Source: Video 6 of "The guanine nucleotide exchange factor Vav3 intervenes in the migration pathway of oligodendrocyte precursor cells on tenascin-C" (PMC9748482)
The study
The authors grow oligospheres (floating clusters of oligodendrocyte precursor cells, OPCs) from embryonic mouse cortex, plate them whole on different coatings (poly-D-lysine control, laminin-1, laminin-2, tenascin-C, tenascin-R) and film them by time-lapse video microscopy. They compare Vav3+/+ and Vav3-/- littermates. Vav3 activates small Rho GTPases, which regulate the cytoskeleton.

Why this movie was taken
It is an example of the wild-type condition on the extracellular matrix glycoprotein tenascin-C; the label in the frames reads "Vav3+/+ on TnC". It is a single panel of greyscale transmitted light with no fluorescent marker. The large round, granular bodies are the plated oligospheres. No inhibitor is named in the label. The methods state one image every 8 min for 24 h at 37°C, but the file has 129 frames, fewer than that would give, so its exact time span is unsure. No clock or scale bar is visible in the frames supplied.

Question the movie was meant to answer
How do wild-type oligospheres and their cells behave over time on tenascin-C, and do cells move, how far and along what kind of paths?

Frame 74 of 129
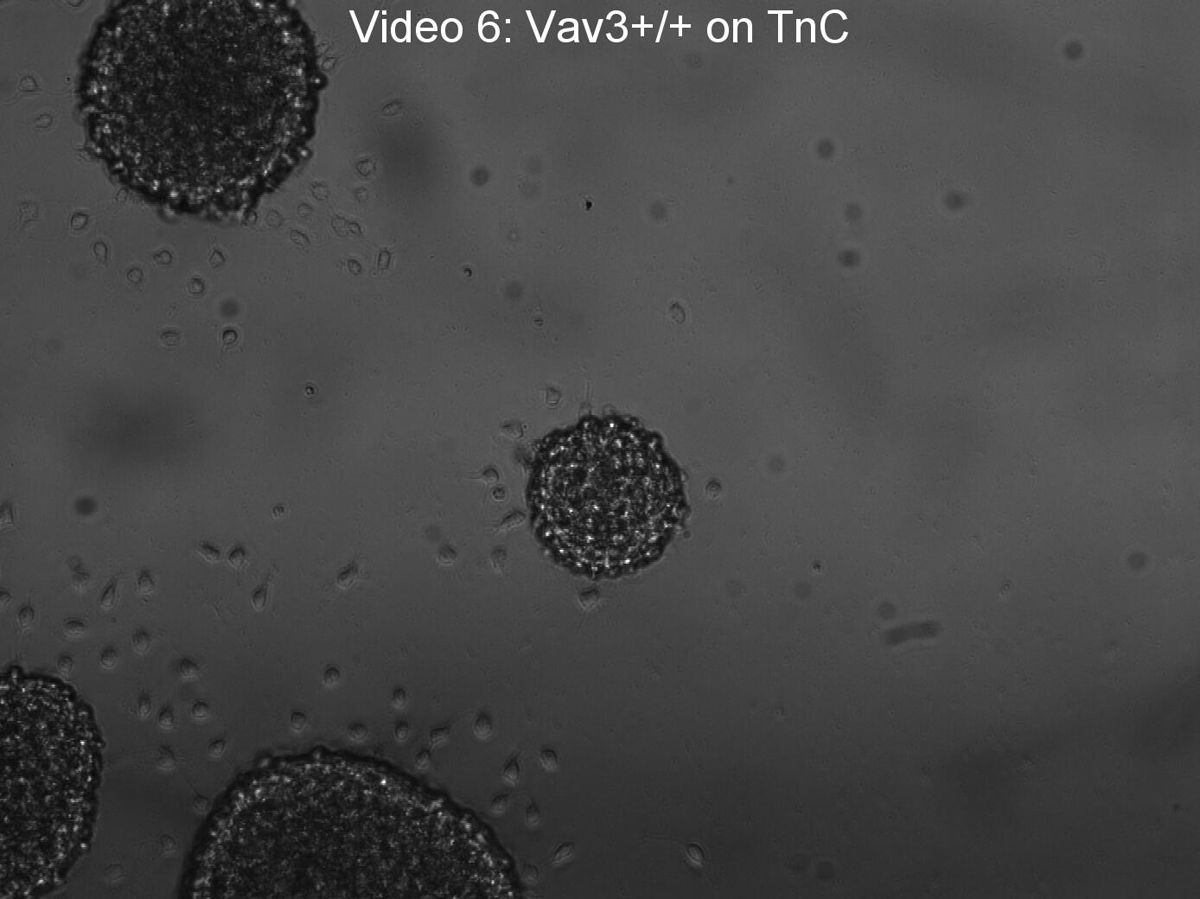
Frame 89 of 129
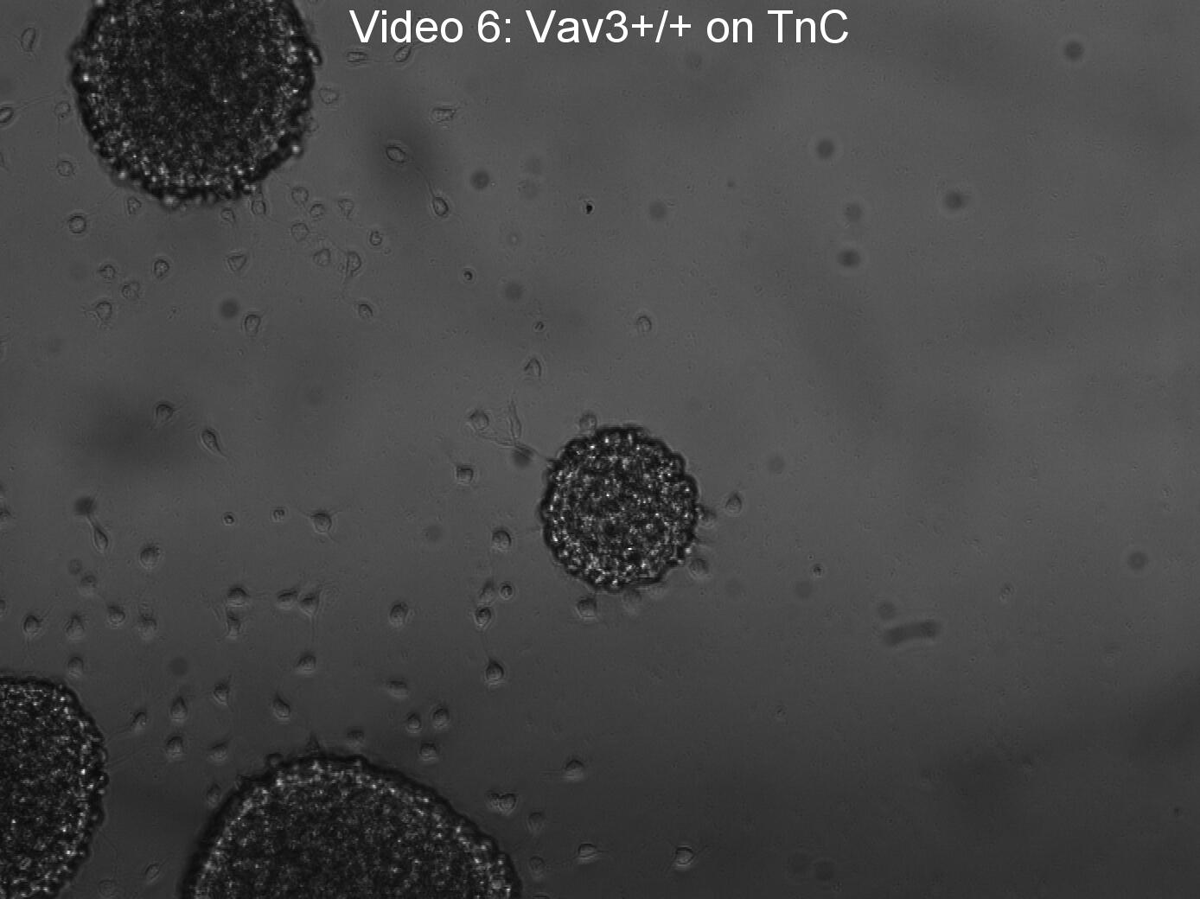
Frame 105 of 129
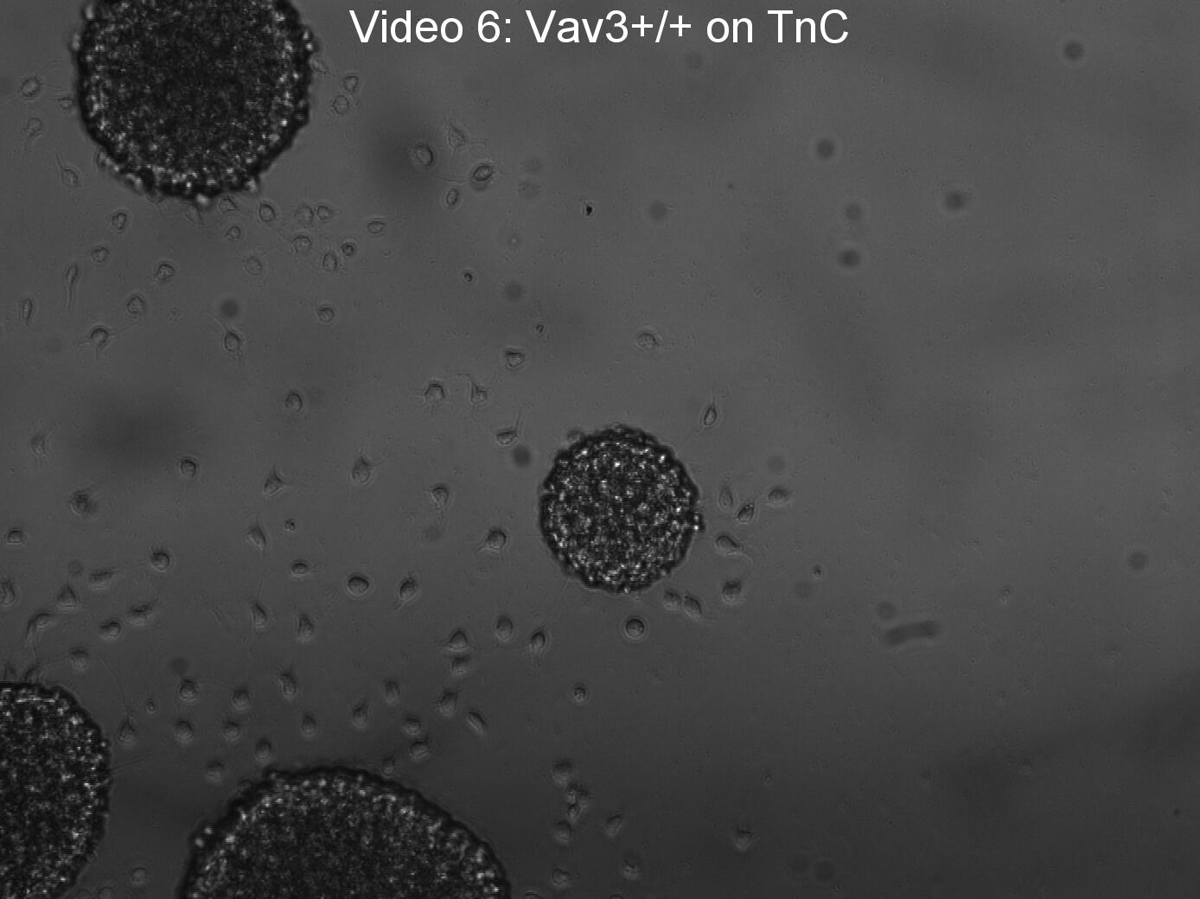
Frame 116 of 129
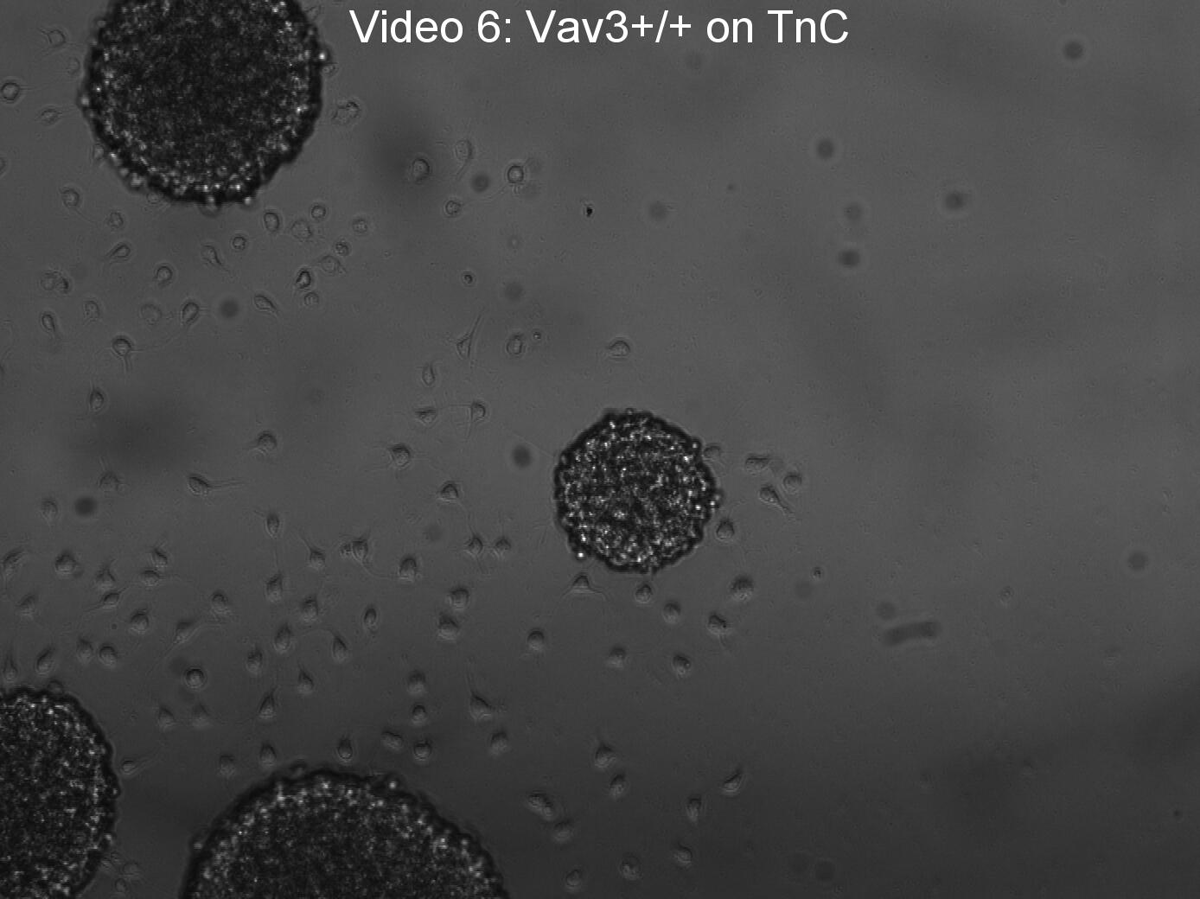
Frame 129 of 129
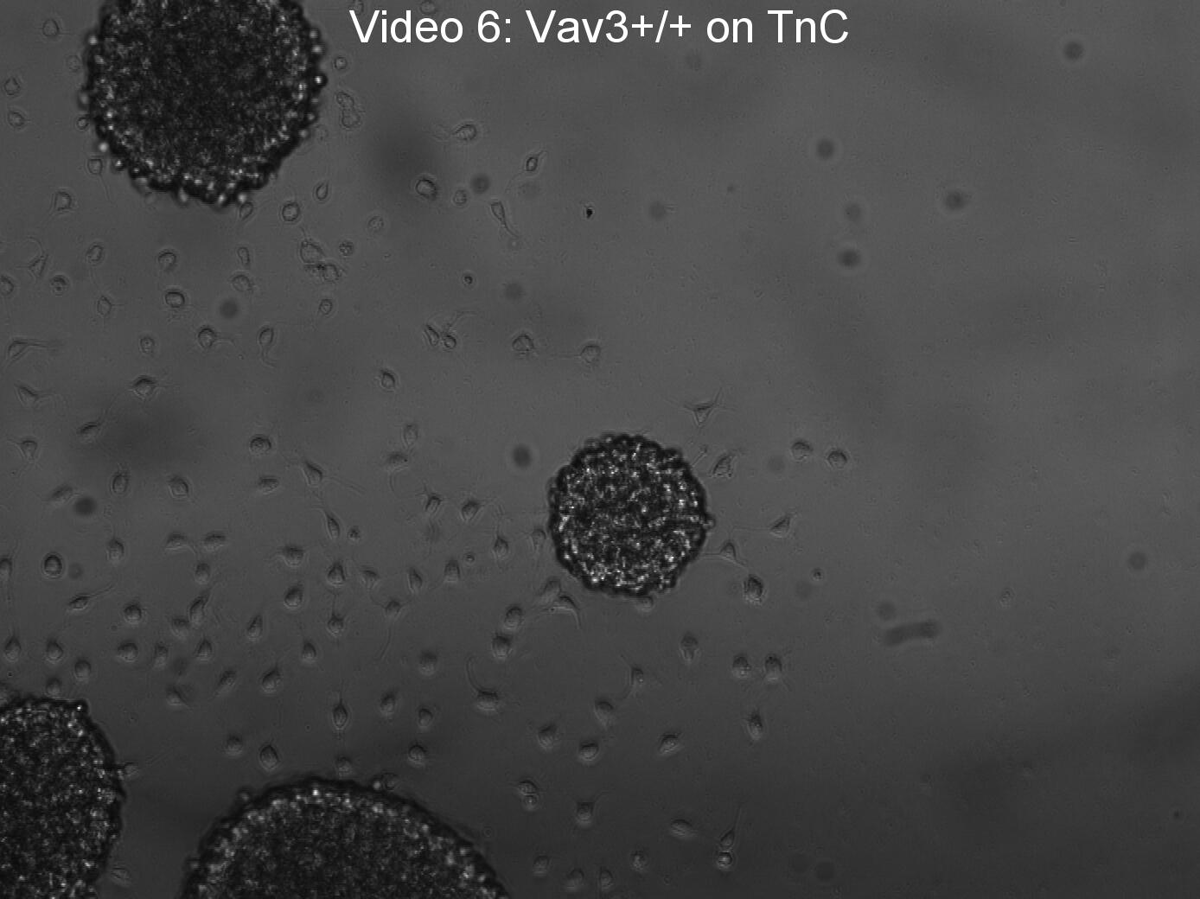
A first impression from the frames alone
Still substrate-bound bodies start moving when migrating OPCs reach them. Seen: one small body holds position through frame 81. It then slides several cell diameters by frame 89, as the long leading process of the first emigrant OPC comes within a few cell diameters. A second holds position to about frame 96 and is displaced by 103, with a crawling cell beside it. A third is still until about frame 116, then lies on the other side of an adjacent OPC by 118 and cannot be identified at 121. The notes favoured passive drift for the first body, but three separate onsets matching cell arrival make handling by cells worth testing. Inference: thin processes or filopodia too fine to resolve may tug, carry or engulf debris, or strip it from the coating. In other work OPCs can take up material, but uptake is not shown here. Counter-evidence: another speck near the arc of cells never moves, and the first body moves without visible contact.

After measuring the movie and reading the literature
One loose particle towed by brain precursor cells
In a film of migrating oligodendrocyte precursor cells, one loose particle was shifted by one cell, carried about 50 µm by a second and left behind, but at least three other particles moved with no cell near them and most specks stayed put when cells passed.

What speaks against the finding comes first. The claim needs motion onset to depend on cell arrival. The speck test does not show that: in Video 1, 83 of 88 specks visited by a cell stayed in place and 88 of 89 unvisited ones did. Of the five visited losses, body A left before any cell came and three are faint marks overrun by cells, not shown to move. The detector missed body B, so it undercounts. Three bodies left with no cell near: A, H and a speck at (850,94). Two other movies gave no convincing example. There is no general rule that still bodies move when OPCs reach them.

The three movements themselves are real. The movie is a thinned copy of Video 1, 129 of its 181 frames, about 24 h at the paper's interval. Stage jitter was removed using static specks.

Body A leaves at frame 85 and slides about 175 px by frame 90. The nearest cell is 83-91 px away, and the emigrant's process does not touch it. A drifted. A, H and C's last jump head mainly towards the bottom of the image, suggesting weak flow or tilt, which is inferred.

Body B is the one clear case of handling, 1 of 3. It is still for about 18 h and moves about 12 px in the frame an OPC touches it. Left alone it rests within 1 px for ten Video 1 frames. A second OPC reaches it and the two move together for about 2.4 h, 66 px or about 50 µm. B then rests within 1 px again until a third OPC meets it. B looks intact on release, so engulfment is not shown. How the cell holds it, and whether B is debris, are untested.

Body C is ambiguous. A cell stands close for about 15 frames, C shifts 7 px, then appears about 50 px beyond the cell and disappears. Release by the cell followed by drift fits; chance proximity also fits.

A dark granule by the small sphere seems to ride on an OPC, lie free and meet an OPC again, but this is by eye only.

The paper's searched text and every figure with TnC data, 4, 5 and 6, report none of this. The nearest paper I opened shows OPCs internalising myelin debris; particle carriage is known in Dictyostelium (abstract). What remains is one instance of external carriage and release. Beads on tenascin-C with membrane-labelled OPCs, imaged each minute, would test it.

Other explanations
Passive drift or convection: explains A, H, speck (850,94) and probably C's last jump; A, H and C move mainly towards the bottom of the image, so the reader's own refutation test is partly met. It explains B alone with probability about 0.05.
Stage jitter, focus or optical dust: evidence against, since displacement remains after registration on static specks; about 0.02.
Chance proximity in a crowded field: serious for C, with a cell beside it for many frames; the speck counts do not show a contact effect. Poor for B's repeated sequence.
B is a small living or dying cell moving by itself: no marker excludes it; against it, 18 h of stillness and rest to within 1 px between contacts; about 0.1.
Phagocytic uptake: not shown. C vanishes and the neighbouring cell later shows dark granules, but identity is unresolved; about 0.1.

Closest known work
PMC12775898 (opened by passages), nearest that I opened: cultured OPCs and oligodendrocytes internalise labelled myelin debris, with time-lapse of internalised myelin moving along oligodendrocyte processes. Same lineage and debris handling; differs in that here a whole particle is carried outside or on the cell and left behind. PMC6364505 (abstract in search only): Dictyostelium picks up and moves microparticles by unspecific adhesion; same act, different cell. PMC9534756 and PMC9889886 (abstracts only): OPCs engulf synapses and ingest axons in mouse cortex; uptake in tissue. What is left as new: one instance of an OPC carrying and leaving a particle. Ten searches at most were allowed, so absence from print is weakly tested.

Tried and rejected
Phase correlation of the cell-free region gave near-zero drift because fixed optical dust dominates; jitter was re-measured on specks. Automatic tracks of H before frame 97 were noisy, the round body left of the small sphere could not be tracked by template, and speck I's track was hijacked by cells; montages were used, and I stays at its site through repeated OPC passage. For B, the match at V1 170 and from V1 175 in a check and the position at V1 172 in a check jump to other objects and were discarded. One of two 'lost' Video 2 specks is still visible. The a check script finished only Video 1. A test of onset against cell distance with enough loose bodies cannot be run: too few bodies move.

